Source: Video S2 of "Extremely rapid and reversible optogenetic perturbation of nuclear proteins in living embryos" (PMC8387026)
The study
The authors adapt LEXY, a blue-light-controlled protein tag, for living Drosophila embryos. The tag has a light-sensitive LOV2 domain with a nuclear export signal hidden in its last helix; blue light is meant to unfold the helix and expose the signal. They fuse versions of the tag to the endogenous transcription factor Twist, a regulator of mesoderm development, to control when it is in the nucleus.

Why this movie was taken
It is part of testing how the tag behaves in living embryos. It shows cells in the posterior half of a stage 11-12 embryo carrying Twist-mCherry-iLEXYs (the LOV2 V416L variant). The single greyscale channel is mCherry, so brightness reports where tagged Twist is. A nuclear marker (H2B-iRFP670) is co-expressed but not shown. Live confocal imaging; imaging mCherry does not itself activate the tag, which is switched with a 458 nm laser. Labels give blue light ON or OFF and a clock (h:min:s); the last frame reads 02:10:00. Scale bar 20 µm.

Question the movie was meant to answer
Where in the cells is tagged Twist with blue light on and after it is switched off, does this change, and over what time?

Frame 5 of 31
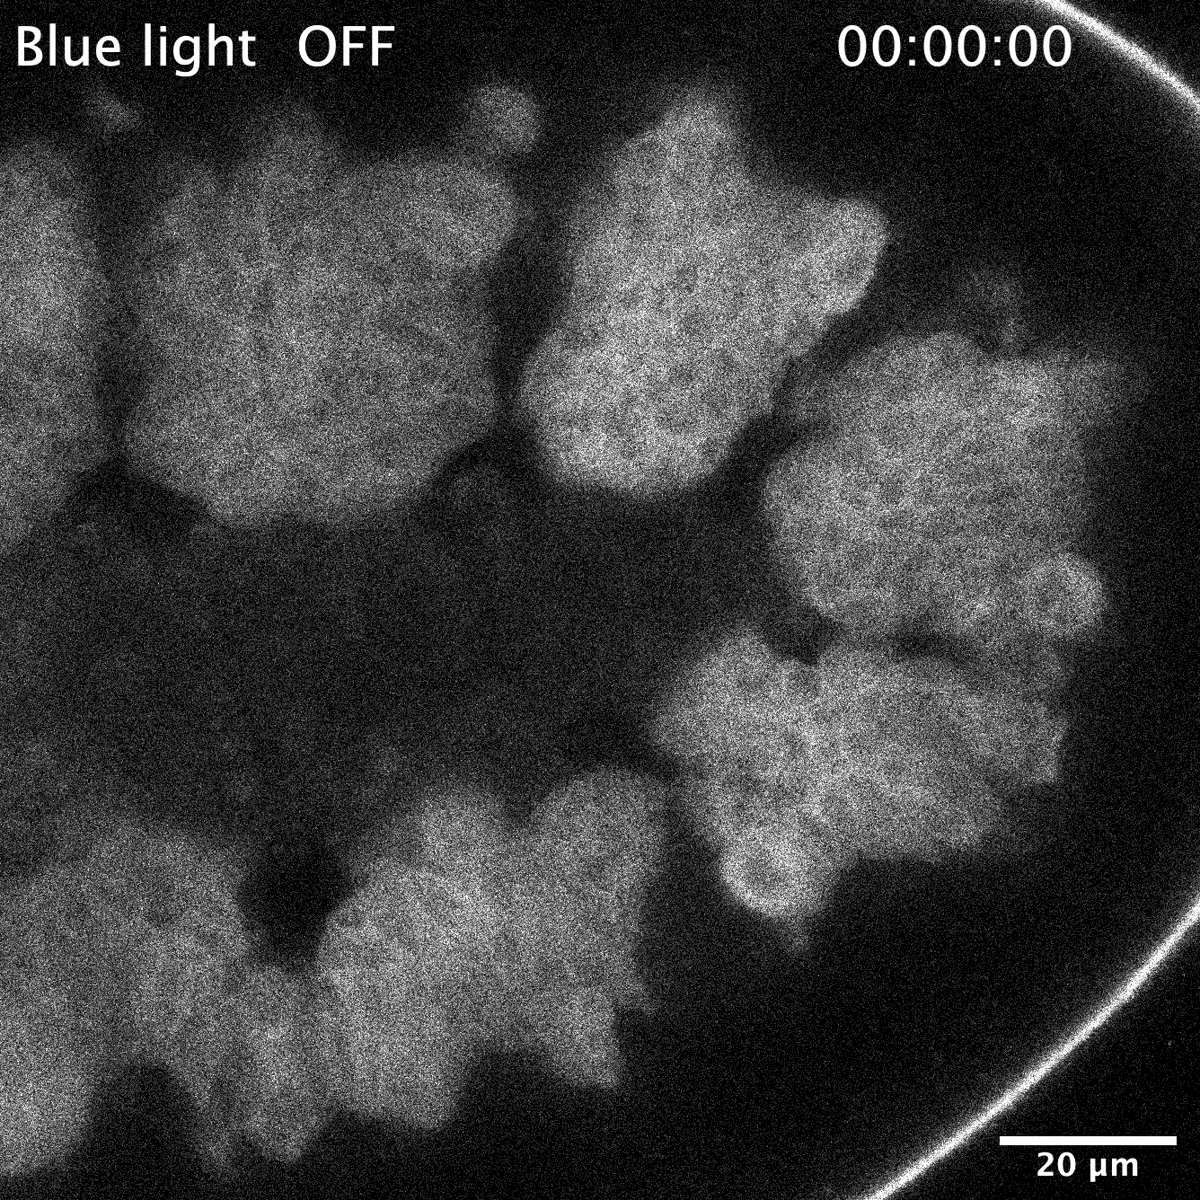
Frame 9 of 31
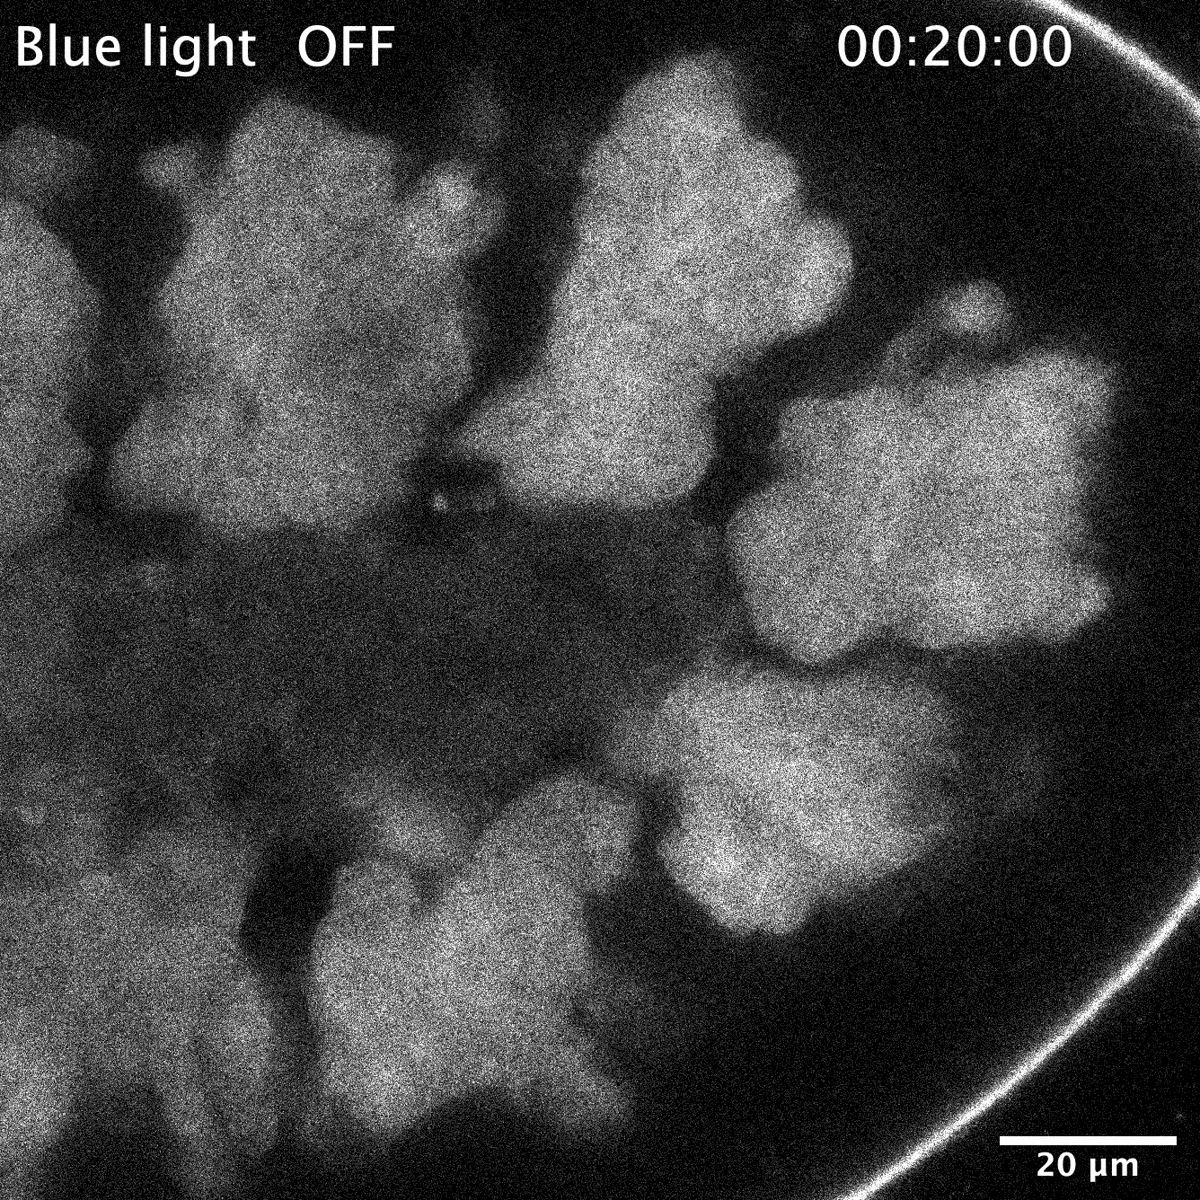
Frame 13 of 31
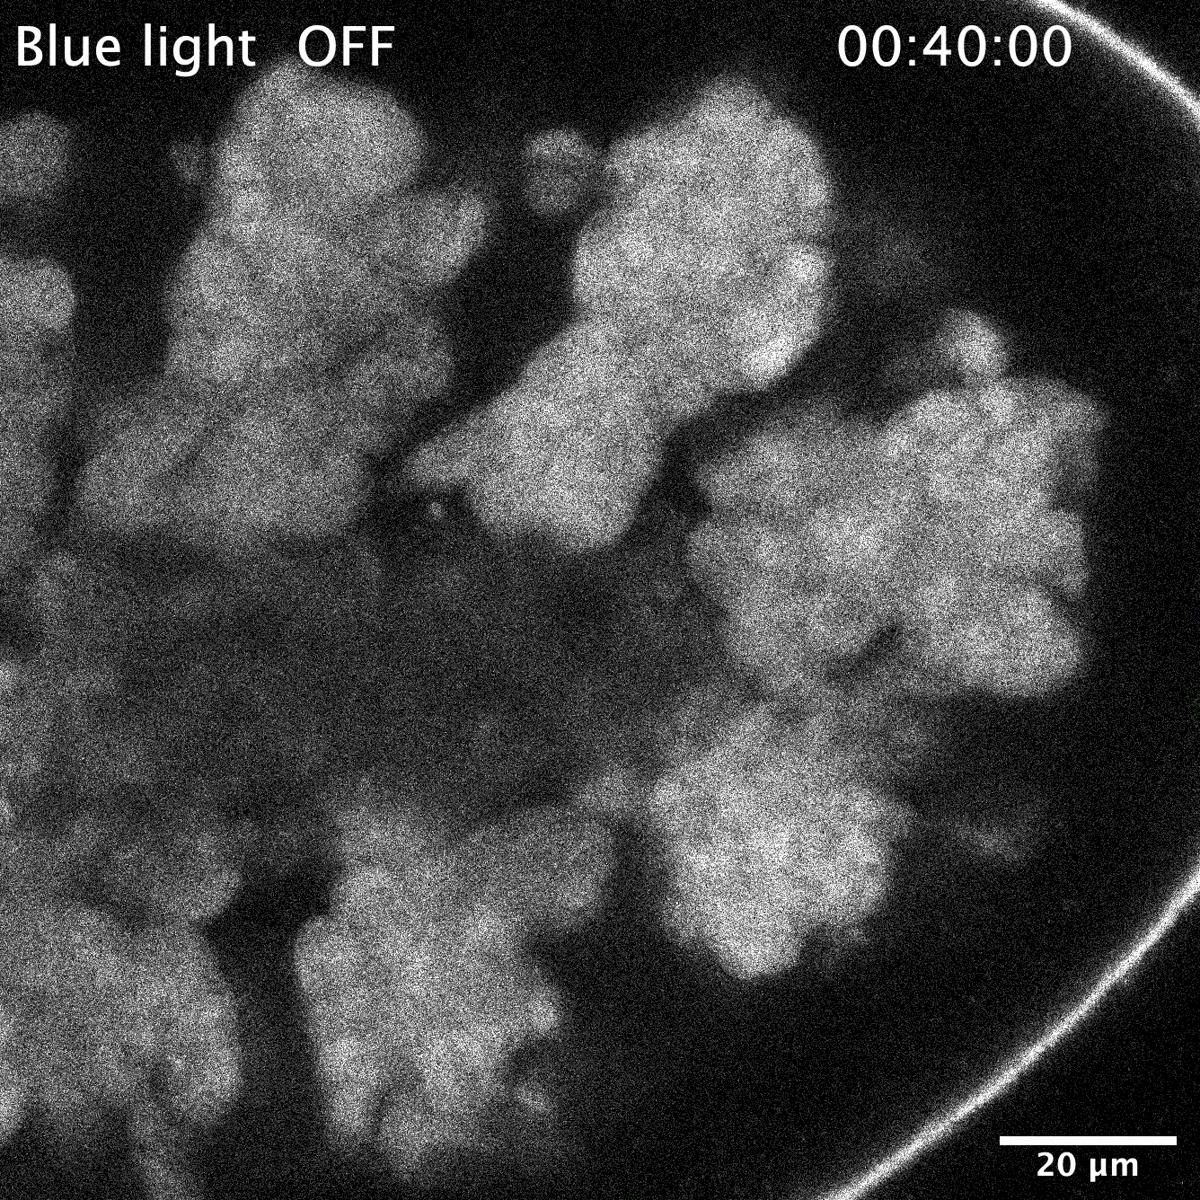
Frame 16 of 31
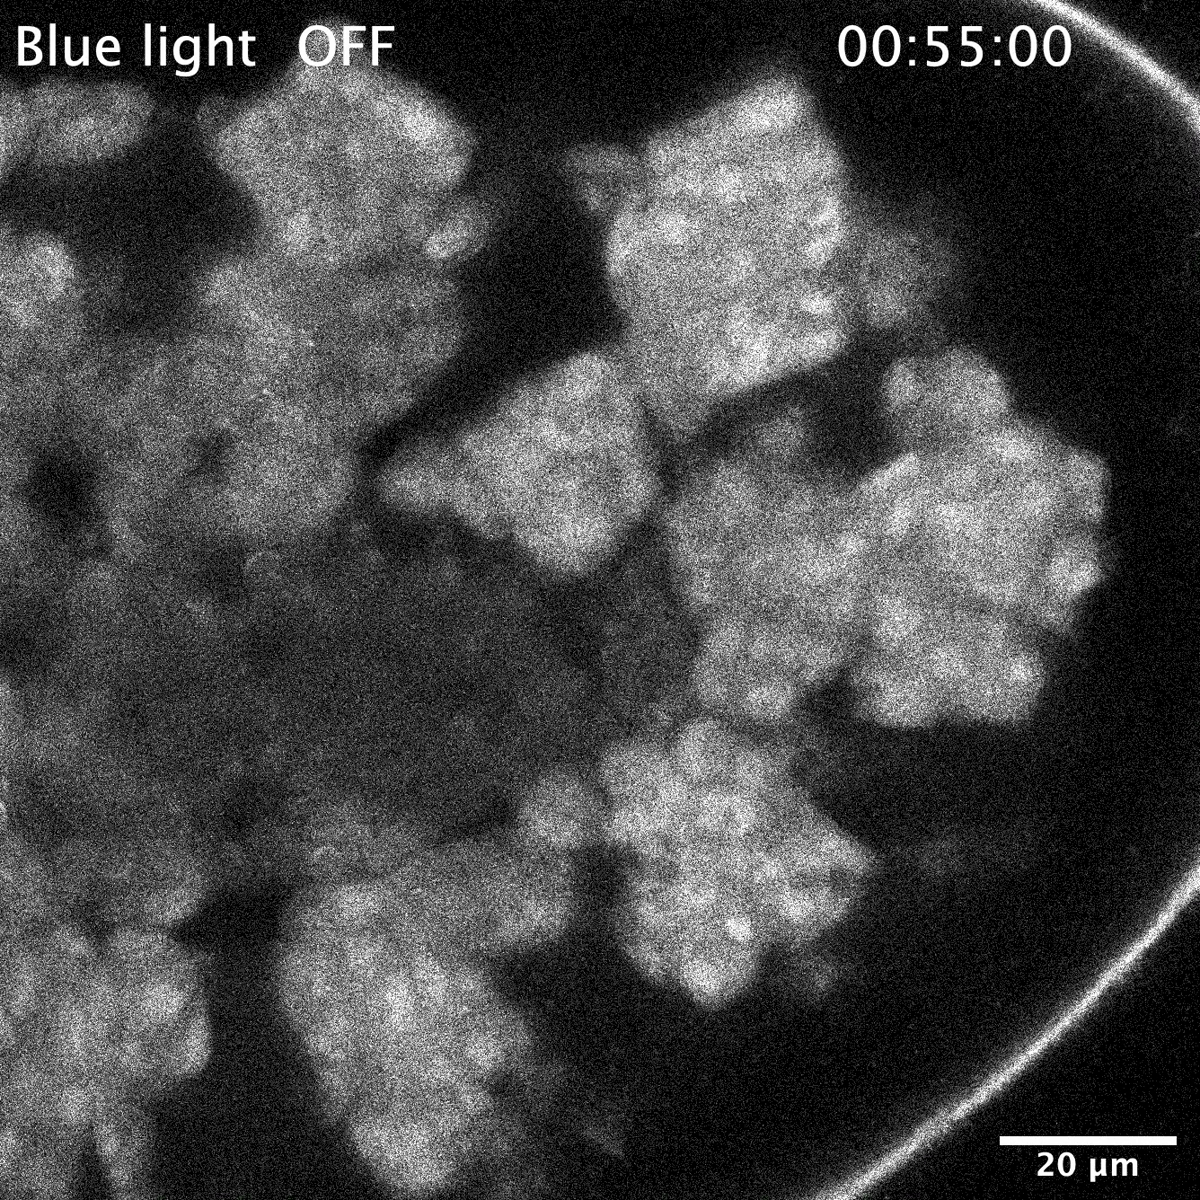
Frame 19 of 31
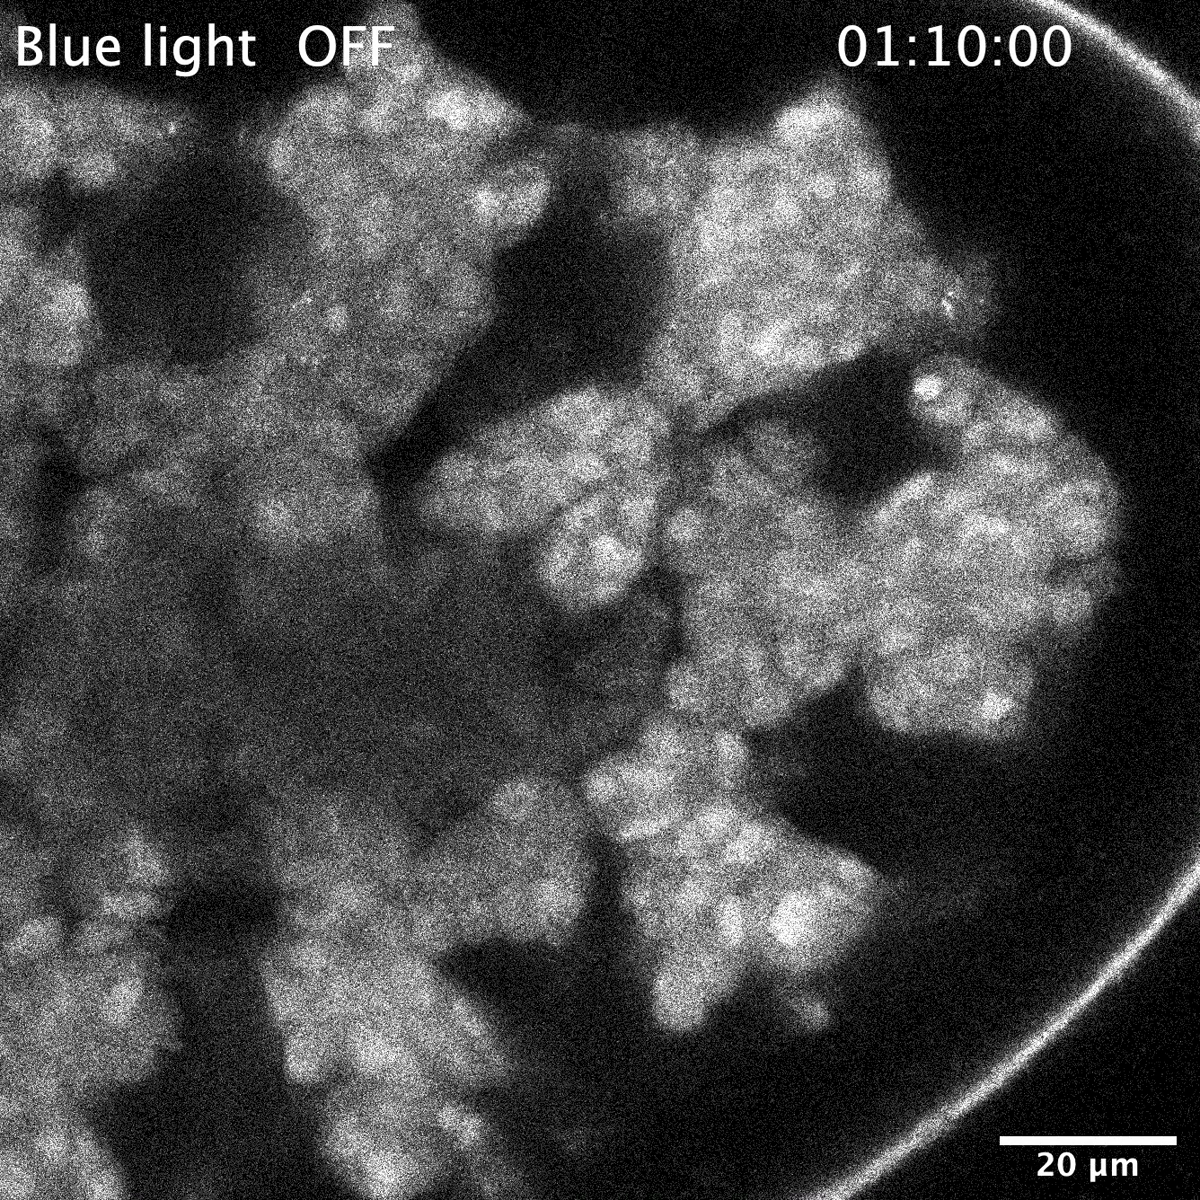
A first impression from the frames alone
Twist reverses its nuclear contrast slowly, and the early and late phases may follow one slow process near the purified V416L rate. Seen: nuclei are darker than cytoplasm at light-off, even with it by about 15-20 min, weakly brighter by 35-40 min, and still gaining until about 110 min. Inference from the rough contrasts in the notes: a nuclear-to-surround ratio rising from 0.8 through 1.0 at 20 min toward a plateau near 1.5 fits a single exponential of about 60 min, close to the 72 min constant of purified V416L. That would argue against the roughly tenfold faster relaxation reported for another slow LOV2 variant in cells. A higher true plateau or new synthesis would change the estimate, and the cells in view change. The apparently fast early loss of dark patches need not be a separate fast phase, because low contrast disappears into noise.

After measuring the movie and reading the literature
Twist's slow nuclear return is already plotted
After blue light is switched off, tagged Twist drifts back into fly embryo nuclei over about two hours, as the paper already plots; the movie's blurred contrast fits one 60-minute exponential, but the paper's own cell measurements rise almost in a straight line, so the underlying rate stays uncertain.

What cannot be tested comes first. The nuclear channel is not shown, cells were not tracked, there is one recovery movie, and no time-matched dark embryo. Cause and exact rate are therefore inference.

What is seen is solid. At light-off nuclei are darker than cytoplasm. Nuclear-scale contrast reaches its null at 15-20 min in 4 of 4 regions of this embryo, then bright nuclei emerge and strengthen until about 115 min. The metric detects the known light-on change in Video S1, and saturation or block brightness cannot create the reversal.

This is already the paper's result. Its legend assigns this movie to Figs 2C and S2D, with recovery half-time about 50 min and full return near 120 min. Figs 1 and S1 add dark localisation only.

The kinetic interpretation is partly supported. In its favour, the movie's signed contrast fits one exponential of 60.2±3.4 min, and an exponential beats a line in 4 of 4 regions, with constants of 45-86 min. Against it, the paper's hand-segmented ratio, which I read by eye, climbs from 0.64 to about 2.9 nearly in a straight line, not toward a plateau of 1.5. Converting that curve to contrast does not remove the disagreement. Blur, the forced zero and changing cells favour trusting the paper's ratio, but its cell number was not found.

Nor is a fast early phase firmly excluded. The published curve shows none, yet 2 of 4 movie regions rise over twice as fast before 20 min as after; my transform probably exaggerates this.

Localisation is also not the lit fraction. If shuttling is near equilibrium, N/C depends nonlinearly on it. Fixed-plateau modelling of the published curve prefers about 35 min, a free plateau about 48 min, 72 min needs a high plateau, and a 31-fold depletion would imply about 22 min. A tenfold faster decay requires import too slow to match wild-type LEXY's 1.5-min recovery. Purified V416L has 4.3x10^3 s. The contrasting cell result concerns V416I optoNES, 84 versus 821 s, and its authors blame sequence and temperature rather than the cell interior, so no contradiction follows.

Slow LOV2 reversion is the likeliest limit, because half-time follows variant in 3 of 3 lines. What remains new is a modest, unresolved question of curve shape. Tracked ratios across variants, each with its own dark plateau, would decide it.

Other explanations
(1) Single exponential, about 60 min, directly reporting LOV2 decay: supported by my movie contrast in 4 of 4 regions, contradicted by the published N/C shape, and localisation need not be proportional to lit fraction; 25%. (2) About tenfold faster LOV2 decay with import limiting: a 7-min decay fits only with import about 0.008 per min (rms 0.055), fails with faster import (0.23-0.25), and conflicts with about 1.5 min return of wild-type LEXY on Twist; but that comparison is across embryos and stages; 7%. (3) New Twist, turnover, mitosis or changing cells feeding the late rise: early 15% rise in block mean allows it, S2D's cytoplasmic fall argues against it as main cause; contributor 30%, main cause 5%. (4) Focus or tissue change: cannot explain sign reversal, may shape late saturation. (5) Separate fast early phase: not in the published curve (0.004 per min in 0-20 min), but in 2 of 4 movie regions the 0-20 min slope (0.010) exceeds the 20-60 min slope (0.004) by over twofold. The forced null probably inflates this; two phases remain untested, 10%.

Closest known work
Nearest: PMC8387026 (source, opened): same movie, curve and half-time; left as new is only the shape comparison, which is unresolved. PMC3867380 (opened): purified AsLOV2-V416L tau 4.3x10^3 s at room temperature; no transport. PMC7547724 (opened): V416I optoNES 84 s in HEK cells versus 821 s cell-free, ascribed to flanking sequence and temperature with no evidence for an intracellular effect; V416L not found in passages returned. PMC4748110 (opened): original LEXY recovers fully in about 15 min in HEK cells. PMC4104460 and PMC11993255 (opened): no V416L recovery kinetics found.

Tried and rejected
My first version said the 60-min exponential was simply wrong and that no early fast phase was visible; the added test went against both for the movie, and both are narrowed. The convexity of published N/C is weak without the late jump: quadratic term 4.5e-5±3.7e-5 up to 65 min, 6.0e-5±2.6e-5 up to 75 min, so near-linear is safer than S-shaped. Nuclear and contrast curves in S2D fit a line about as well as a sigmoid. Unsigned spread and bright-spot curves after 20 min also favoured saturation over a line for 3 of 4 measures, with poorly fixed tau 98-139 min (the fourth, bright median, favoured a line). Movie null at 15-20 min comes earlier than the published crossing at 30 min, unexplained. Raw variance and third-moment skew were corrupted by bright puncta. Single-cell tracking not attempted at 5-min spacing without the nuclear channel.

